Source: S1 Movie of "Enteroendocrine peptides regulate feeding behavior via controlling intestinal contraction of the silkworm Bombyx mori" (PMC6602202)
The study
The authors work with peptides from the midgut of silkworm larvae and test what they do to feeding and to movements of the gut. For the gut tests they open 2-day-old fifth-instar larvae, wash the exposed foregut or hindgut in B. mori Ringer's solution, let it settle for 3 min at 27°C, and record its spontaneous movement with a digital microscope.

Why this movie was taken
It is an example recording of the pharynx (part of the foregut) from a larva fed ad libitum. 100 µL of Ringer's solution alone is added 60 s after recording starts, as the control, and the peptide GSRYa-1 (10⁻⁶ M, in Ringer's) is added at 120 s. Ordinary colour view, with no fluorescent marker; bright white spots are probably reflections from the wet surface. One picture on a black background in the frames checked. No scale bar or clock is visible there, and playback speed is not stated. The movie was identified from file order and caption; the frames carry no label.

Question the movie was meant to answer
How does the pharynx move on its own, and does its movement differ before and after each solution is added?

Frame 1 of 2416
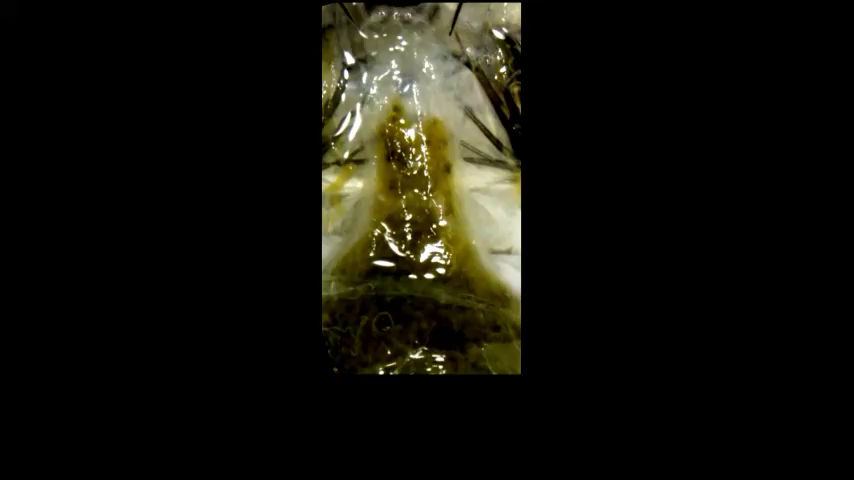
The larva's foregut lies exposed as a muscular tube, running from the pale pharyngeal end nearest the head and flaring into a funnel toward a broad, dark, food-filled region, probably the start of the midgut. The dark branching strands entering from both sides are most likely tracheae, which carry air directly to the gut muscle, so the tissue probably keeps its oxygen supply after dissection.

In caterpillars, striated visceral muscle arranged around and along the foregut squeezes swallowed leaf backward. The frontal ganglion and its nerves drive this rhythm in other lepidopteran larvae, and peptides can tune its rate and strength. Here the preparation first moves on its own, then receives Ringer's solution alone, which tests for effects of touch, fluid and dilution, and finally GSRYa-1 in Ringer's. Only a change beyond the Ringer's response would point to the peptide.

At this baseline moment the gut holds food, as expected of a freely fed larva: yellow-brown material shows through the wall and ends in uneven tips below the pale, apparently emptier anterior part. That part could be contracted, or simply empty or thick-walled. One frame cannot show which, nor whether a contraction is under way.

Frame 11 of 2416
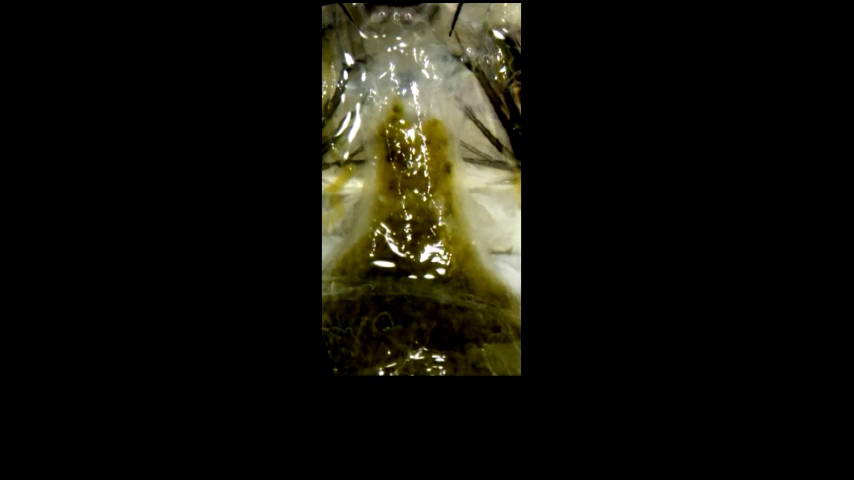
The pale anterior pharynx makes a small, local movement of its own while the food-filled part behind it stays still. Its wet surface changes shape early in the interval, with glints regrouping into lengthwise rows along one flank, and then nearly holds the new form. The tracheae and body wall alongside keep their places, so this is wall movement rather than drift of the whole preparation.

Muscle in the wall is probably shortening or relaxing here, changing its folds. The glints exaggerate slight tilts of the surface, so they cannot tell which. The two food tips keep their positions and outline, so this movement did not visibly push food toward the midgut.

This falls at the very start of the recording, presumably well before the Ringer's addition at 60 s, so it belongs to the spontaneous baseline. Nerve drive from the frontal ganglion could underlie it, but one brief change does not establish a rhythm.

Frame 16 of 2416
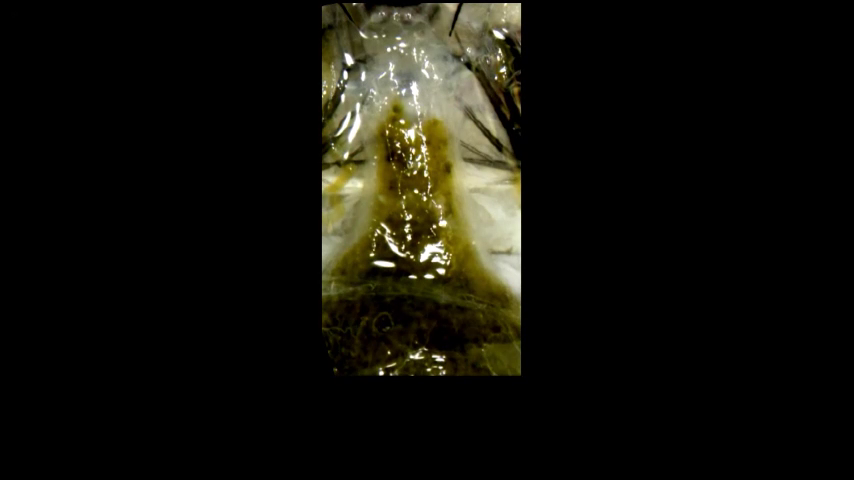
The foregut is almost at rest over these few frames. The walls of the food-filled part keep their width, the two food tips stay where they were, and the pale pharynx holds nearly the shape it reached earlier, so no squeeze travels along the tube and no food is displaced.

A tiny wet patch on one flank, just ahead of where the foregut flares, shines more strongly again after dimming early in the movie. The tissue beneath and around it does not shift, so this is more likely a flicker in the film of Ringer's than a change in muscle tension.

The small pharyngeal movement noted before has therefore not spread backward as a visible wave. The interval is too short to tell a pause between contractions from a generally quiet gut.

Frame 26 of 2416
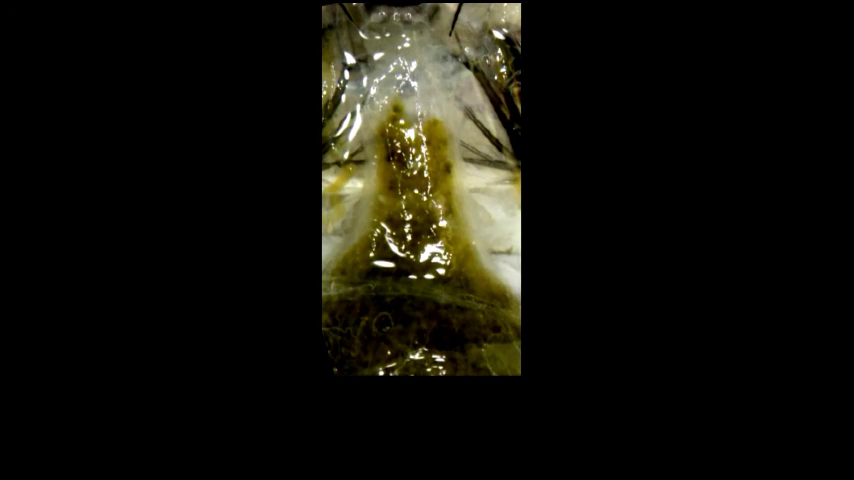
The anterior pharynx moves again after its brief rest, so the quiet noted before was a pause rather than a lasting stillness. Most of the change comes quickly, early in the interval: the wet wall loses the lengthwise rows of glints on one flank, which turns smooth, while a peaked line of folds or ridges appears nearer the midline. The wall then settles more slowly, with only small changes between the folds.

Because those rows formed in the earlier movement, this may be its reversal, one group of muscles contracting, holding and then relaxing. A second, separate contraction pulling the wall differently would also fit, since the glints show tilt but not tension.

The two food tips and the walls of the food-filled part stay put, so the movement again remains local, with no visible wave or transport toward the midgut. Repeated activity fits spontaneous motor drive, but two movements are too few to give a rate.

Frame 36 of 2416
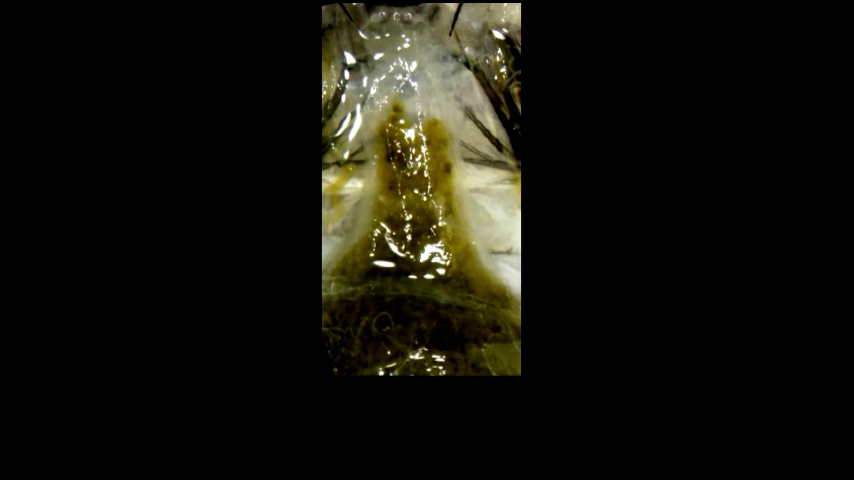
The foregut rests again. The pharynx keeps the peaked folds it took on in its second movement, while the food tips and the walls of the food-filled part stay where they were. The wall is therefore either relaxed or holding a steady contraction, and its shape alone cannot say which. Still no wave runs backward and no food moves toward the midgut.

The tiny wet patch just ahead of the flare dims once more, although the pharynx is holding still. It has now brightened and dimmed several times without keeping step with the pharyngeal movements, so it reports the unsteady film of Ringer's rather than tension or pressure passed back from the pharynx. The muscle behind the pharynx gives no visible sign of taking part.

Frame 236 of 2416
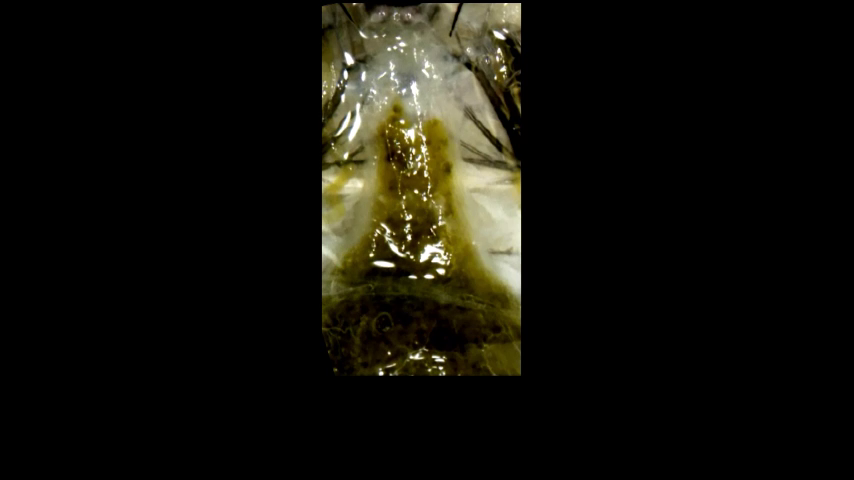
The pharynx is cycling between two recurring shapes, so its spontaneous activity is a steady rhythm rather than isolated twitches. Since the first fold its wall has drawn toward the midline four more times, about every 45 frames, with single intervals of roughly 40 to 50. In a companion ileum recording of this study, two additions planned 60 s apart lie about 1,865 frames apart, which suggests some 30 frames per second and so a cycle of about 1.5 s. Each folded phase lasts about 25 to 30 frames and each open phase about 15 to 25, when the folds spread to both sides of a darker central patch and a row of glints returns on the flank. The return to the same folds supports contraction and relaxation over unrelated pulls, though which shape is the contracted one remains unclear.

A repeating motor burst from the frontal ganglion, known in other caterpillars, probably drives this. The food tips stay put, so these cycles move no visible food backward. At the very end a blurred pale object comes over one side of the flare and hides the food margin there; it is probably the approaching pipette or its fluid, not a movement of the gut. This is the untreated baseline against which later changes must be judged.

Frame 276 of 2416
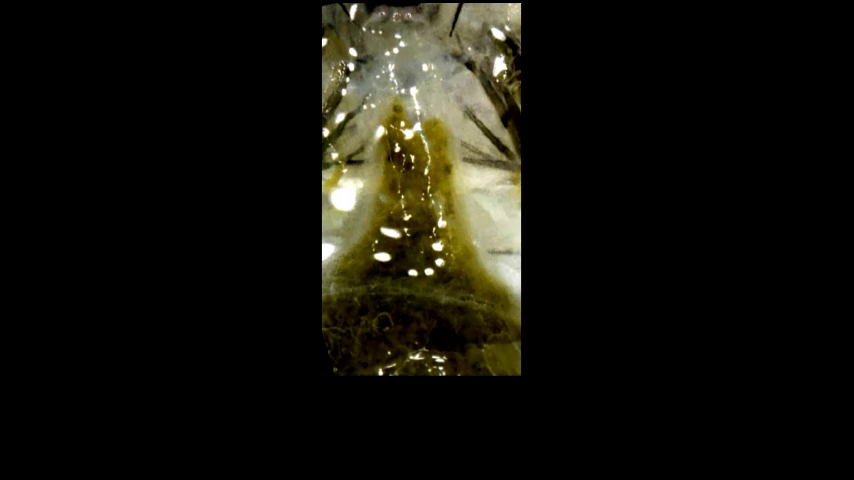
The preparation now receives fluid, almost certainly the Ringer's control, so the foregut's spontaneous baseline ends here. Broad reflective sheets sweep quickly across the pharynx and food-filled part, then clear more slowly. Smoother highlights and fine lengthwise rows reappear as a deeper film probably drains and settles over the wall's ridges. At about 30 frames per second this comes some 8 s into the movie, so if it is the addition planned for 60 s, the movie starts late in the baseline recording.

The gut shows no strong reaction. When the glare lifts, the pharynx is in its open form around the darker central patch and stays there for at least 20 frames, while the food tips and the walls of the food-filled part are where they were. A fold was due at about the moment the fluid arrived, and glare hides the pharynx just then, so a fold or brief twitch could be missed. Stretch and touch can alter visceral muscle activity in insects. Because the new film resets the glints, later movement must be judged by folds and food margins.

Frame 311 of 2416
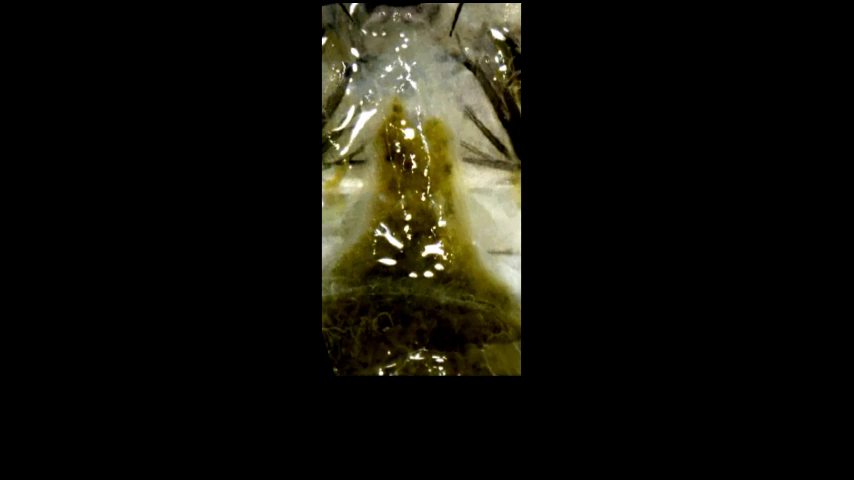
The pharynx keeps cycling after the fluid arrives, so the probable Ringer's addition has not stopped its spontaneous movement. Its wall first stays open around the darker central patch, then snaps within a few frames into the peaked folds seen in the baseline. The dark patch is lost as the folds draw toward the midline, and the wall then holds that shape. A return to a familiar form, with an abrupt start and a steady hold, fits a muscle-driven switch better than draining fluid, though which form is contracted remains unclear.

The surrounding film changes differently: broad reflections over the body wall slide away gradually, and those over the flare slowly narrow and branch, probably as Ringer's thins over the wall's ridges. The food tips and side walls stay in place, so this movement carries no visible food toward the midgut. The motor drive, probably from the frontal ganglion, apparently survives the touch and dilution, but one switch cannot show whether its rate changed.

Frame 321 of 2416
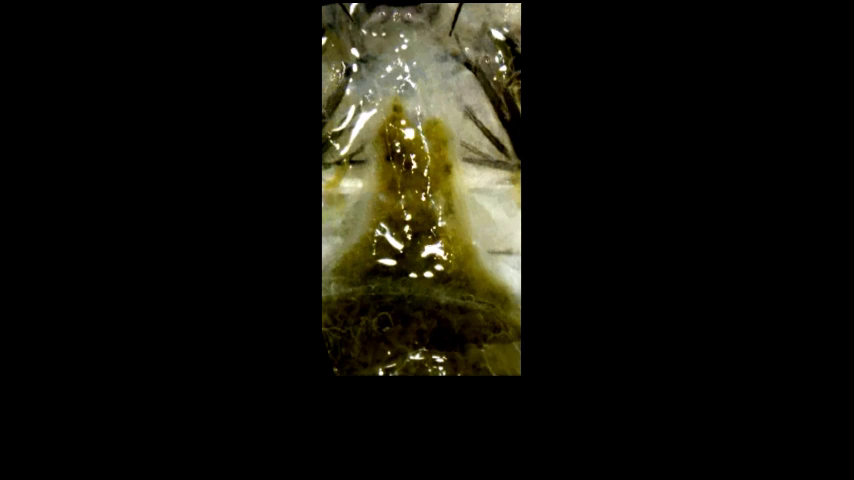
The pharynx holds the peaked folds it snapped into just before, so its muscle is in the steady phase of the cycle. The ridges near the midline barely change, and neither the food tips nor the walls of the food-filled part shift. This hold has now lasted about 30 frames, or one second at 30 frames per second, already as long as the longest folded phases of the baseline, which lasted about 25 to 30 frames. The probable Ringer's addition has therefore not shortened the pause and may be lengthening it slightly, perhaps because touch, stretch or cooling by the fluid delays the next motor burst.

The film of Ringer's is still thinning over the flare, but no wave travels backward and no food moves.

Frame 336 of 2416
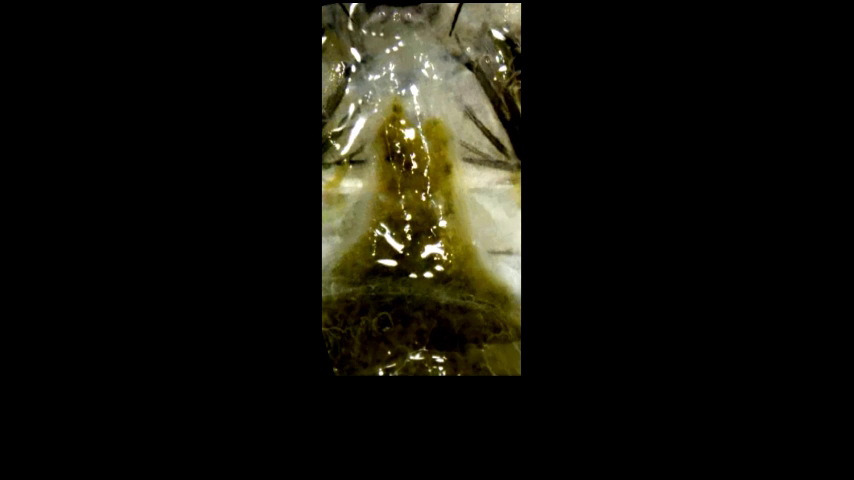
The pharynx leaves its hold and opens again, completing a cycle after the probable Ringer's addition. The folds near the midline first shift slightly. Within about five frames they spread to both sides of the darker central patch, a bright ridge forms along the furrow leading toward the food-filled part, and the wall then holds this shape. The folded phase lasted close to 40 frames, about 1.3 s, against 25 to 30 in the baseline, so the first cycle after the fluid is a little slow. Touch, stretch, cooling or dilution could each do this, which is why the Ringer's control is needed.

The opening itself is as quick and as wide as before, so the muscles have lost no visible strength. Alternating bursts and pauses from the frontal ganglion could produce such quick switches and steady holds, but which shape is contracted remains unclear. The food tips and side walls still do not move, so the cycle continues without visible transport.

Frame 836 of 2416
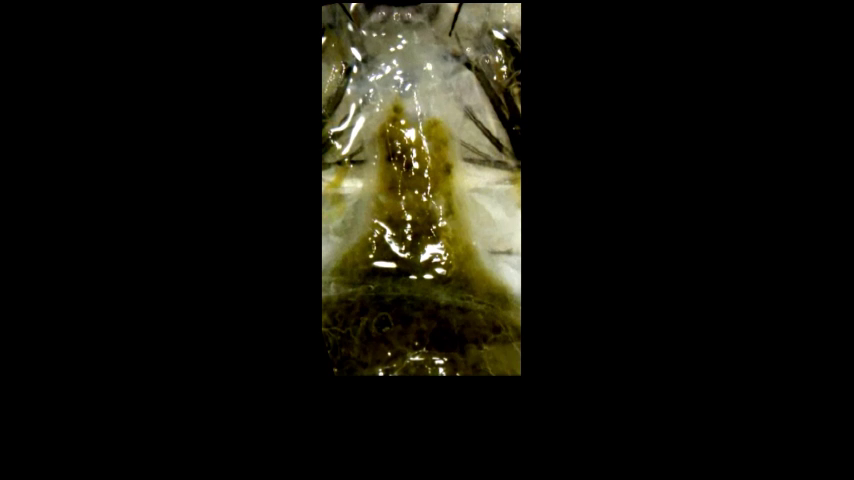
The pharynx still cycles between its peaked and open forms, so its motor drive, probably from the frontal ganglion, has persisted with full swing. In the view nearest this moment the wall opens fully, brightening the ridge along the furrow, then folds toward the midline, holds that shape for about 15 frames and begins to spread again.

The rhythm has changed pace since the fluid arrived about 20 s ago. The first few folds came roughly 50 frames apart, a little slower than the 45 of the baseline, and the later ones about 40 apart, or 1.4 s. The preparation is therefore no longer slowed by the fluid and now runs slightly faster than before it. Recovery from touch and cooling, slow warming, or drift in the dissected tissue could explain this. No second flood has crossed the preparation, so only the probable Ringer's control is acting and none of the change can be put down to GSRYa-1. The food tips remain in place, showing no lasting transport toward the midgut.

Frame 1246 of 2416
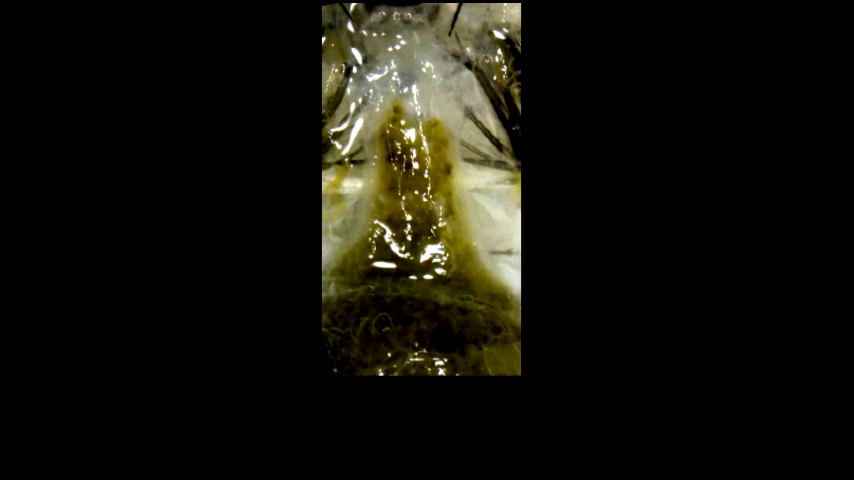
The pharynx is still running the same two-phase cycle, so its motor rhythm has lasted across the many cycles since the last view. The wall finishes opening, folds toward the midline within about five frames, holds for about 20, then spreads more gradually back around the dark patch.

Over these cycles folds have come about every 36 frames, or 1.2 s, against about 40 a little earlier and 45 before any fluid. The rhythm has thus quickened by roughly a fifth from baseline, about 33 s after the probable Ringer's addition and with no other fluid added. This slow drift belongs to the control period, so a peptide effect must be judged against the pace just before its addition as well as against the first baseline.

The long folded hold and shorter open phase suggest that folding is the resting form and opening a muscle burst, perhaps by dilator muscles, which in locusts are supplied by frontal ganglion nerves [PMC3429060]. A sustained squeeze by circular muscle would also fit. The food tips and side walls have not shifted, so even prolonged cycling has moved no visible food toward the midgut.

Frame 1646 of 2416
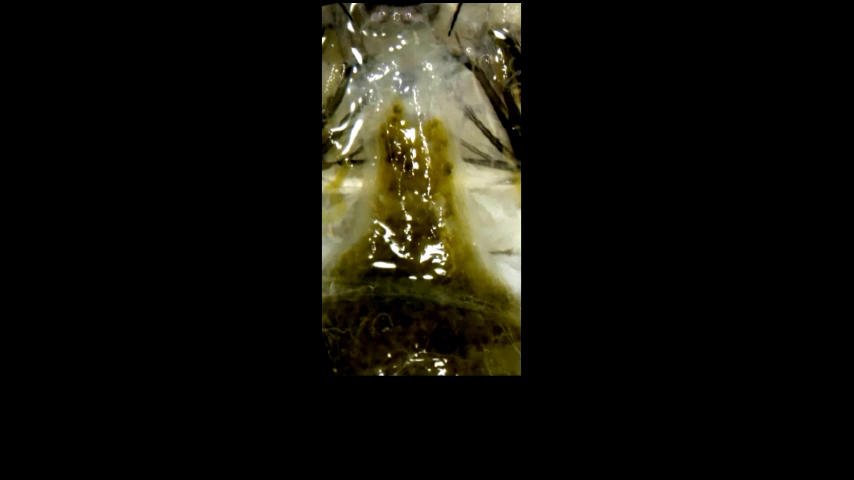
The pharynx keeps its rhythm with no visible loss of range, so its motor drive and muscles still work well, about 47 s after the probable Ringer's addition. Folds still come about every 36 frames, or 1.2 s, so the quickening seen earlier has levelled off. The wall widens progressively around the dark patch, snaps into midline folds within about five frames, holds them for almost 20, then begins to open again.

The open phase lasts about 15 frames, so it is less brief than I suggested. Slow opening and fast folding would fit compressor muscle contracting sharply and then relaxing, which weakens my lean toward folding as rest. Dilator muscle building tension and suddenly letting go would look the same.

The food tips and side walls have kept their places, so the gut shows neither lasting contraction nor net transport. The control fluid has clearly not suppressed the pharynx, and the preparation shows no sign of tiring.

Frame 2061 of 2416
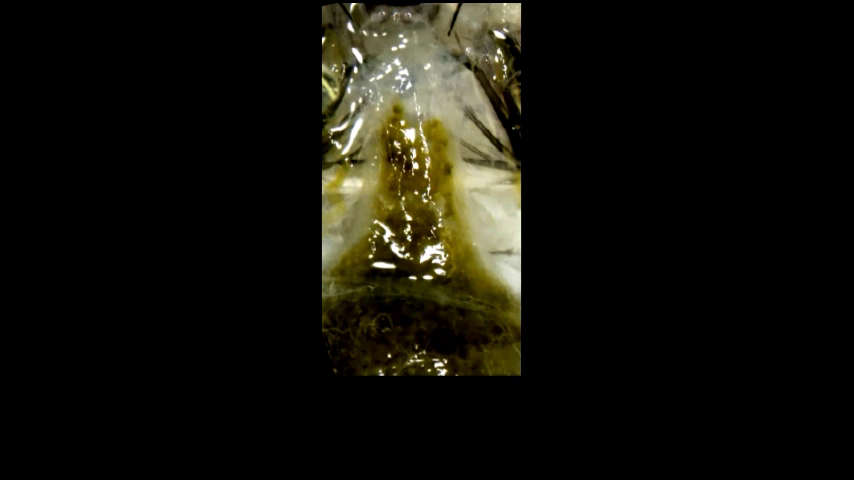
The pharynx is still cycling about a minute after the probable Ringer's addition, and its rhythm is now at its fastest. The last few folds come about 30 to 35 frames apart, or 1.0 to 1.2 s, against 36 in the previous two views and 45 in the baseline. The latest folded phase lasts only about 14 frames and the one before it about 19, so it is mainly the hold that has shortened. The rhythm is not perfectly even: since the last view the wall has once or twice lingered partly open before its next fold.

Shorter pauses between motor bursts from the frontal ganglion could explain this, as could slow warming or other drift in the dissected tissue. No further fluid has been added, so this is the state of the control preparation. The swing between the two shapes is as wide as ever, and the food tips and side walls stay put, so again no visible food moves. Just at the end an object comes into view beside the gut over the body wall, probably the pipette being brought up for the next addition.

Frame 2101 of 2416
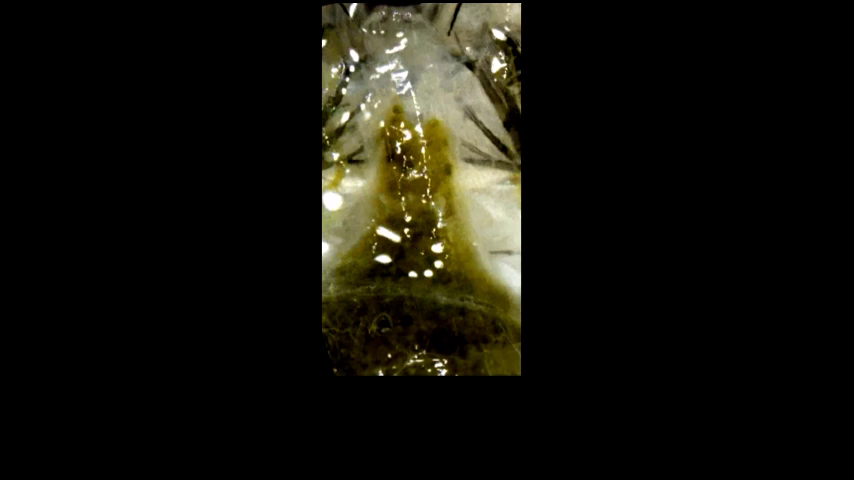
A second flood of fluid reaches the foregut, and by its timing this is almost certainly GSRYa-1. It comes about 1,825 frames after the first, or 61 s at 30 frames per second, just as planned for additions at 60 and 120 s. All the cycling seen until now therefore belongs to the baseline and the Ringer's control.

Liquid first ripples over the pharynx, then spreads back over the food-filled part within about six frames. As the film drains, the pharynx is open around its darker central patch, and by the end its wall is starting to draw toward the midline. Glare hides its first response, so a brief pause or twitch could be missed. The open phase is long, about 40 frames or more, but the pharynx also stayed open unusually long when Ringer's arrived, so touch and dilution can account for it. The food tips and side walls keep their places, so no sustained squeeze or transport follows, and the motor rhythm was not immediately abolished.

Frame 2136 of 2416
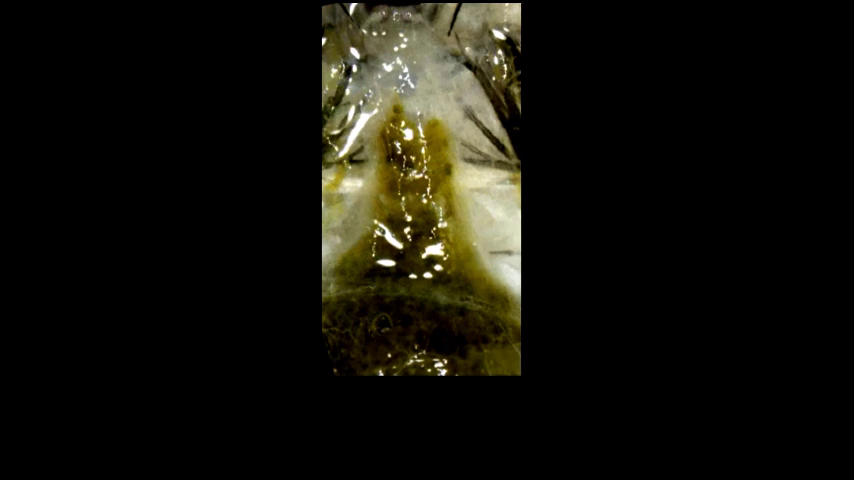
The pharynx completes its fold after the second flood and then pauses. Within about five frames the ridge along the furrow breaks up and a jagged line of folds forms near the midline, and that shape then barely changes for about 25 frames. The lost ridge and steady hold match the folded phase seen before.

The film shifts as the switch occurs, with highlights beside the gut vanishing and a long one forming on its flank, so fluid may exaggerate the movement. Highlights over the flare go on changing slowly while the pharynx holds.

This pause is longer than the 14 to 19 frames just before the fluid, which would mean that motor bursts, probably from the frontal ganglion, come later. Yet the first pause after Ringer's lasted close to 40 frames, so touch or dilution is enough to explain it and no peptide effect is evident. The food tips and side walls stay put.

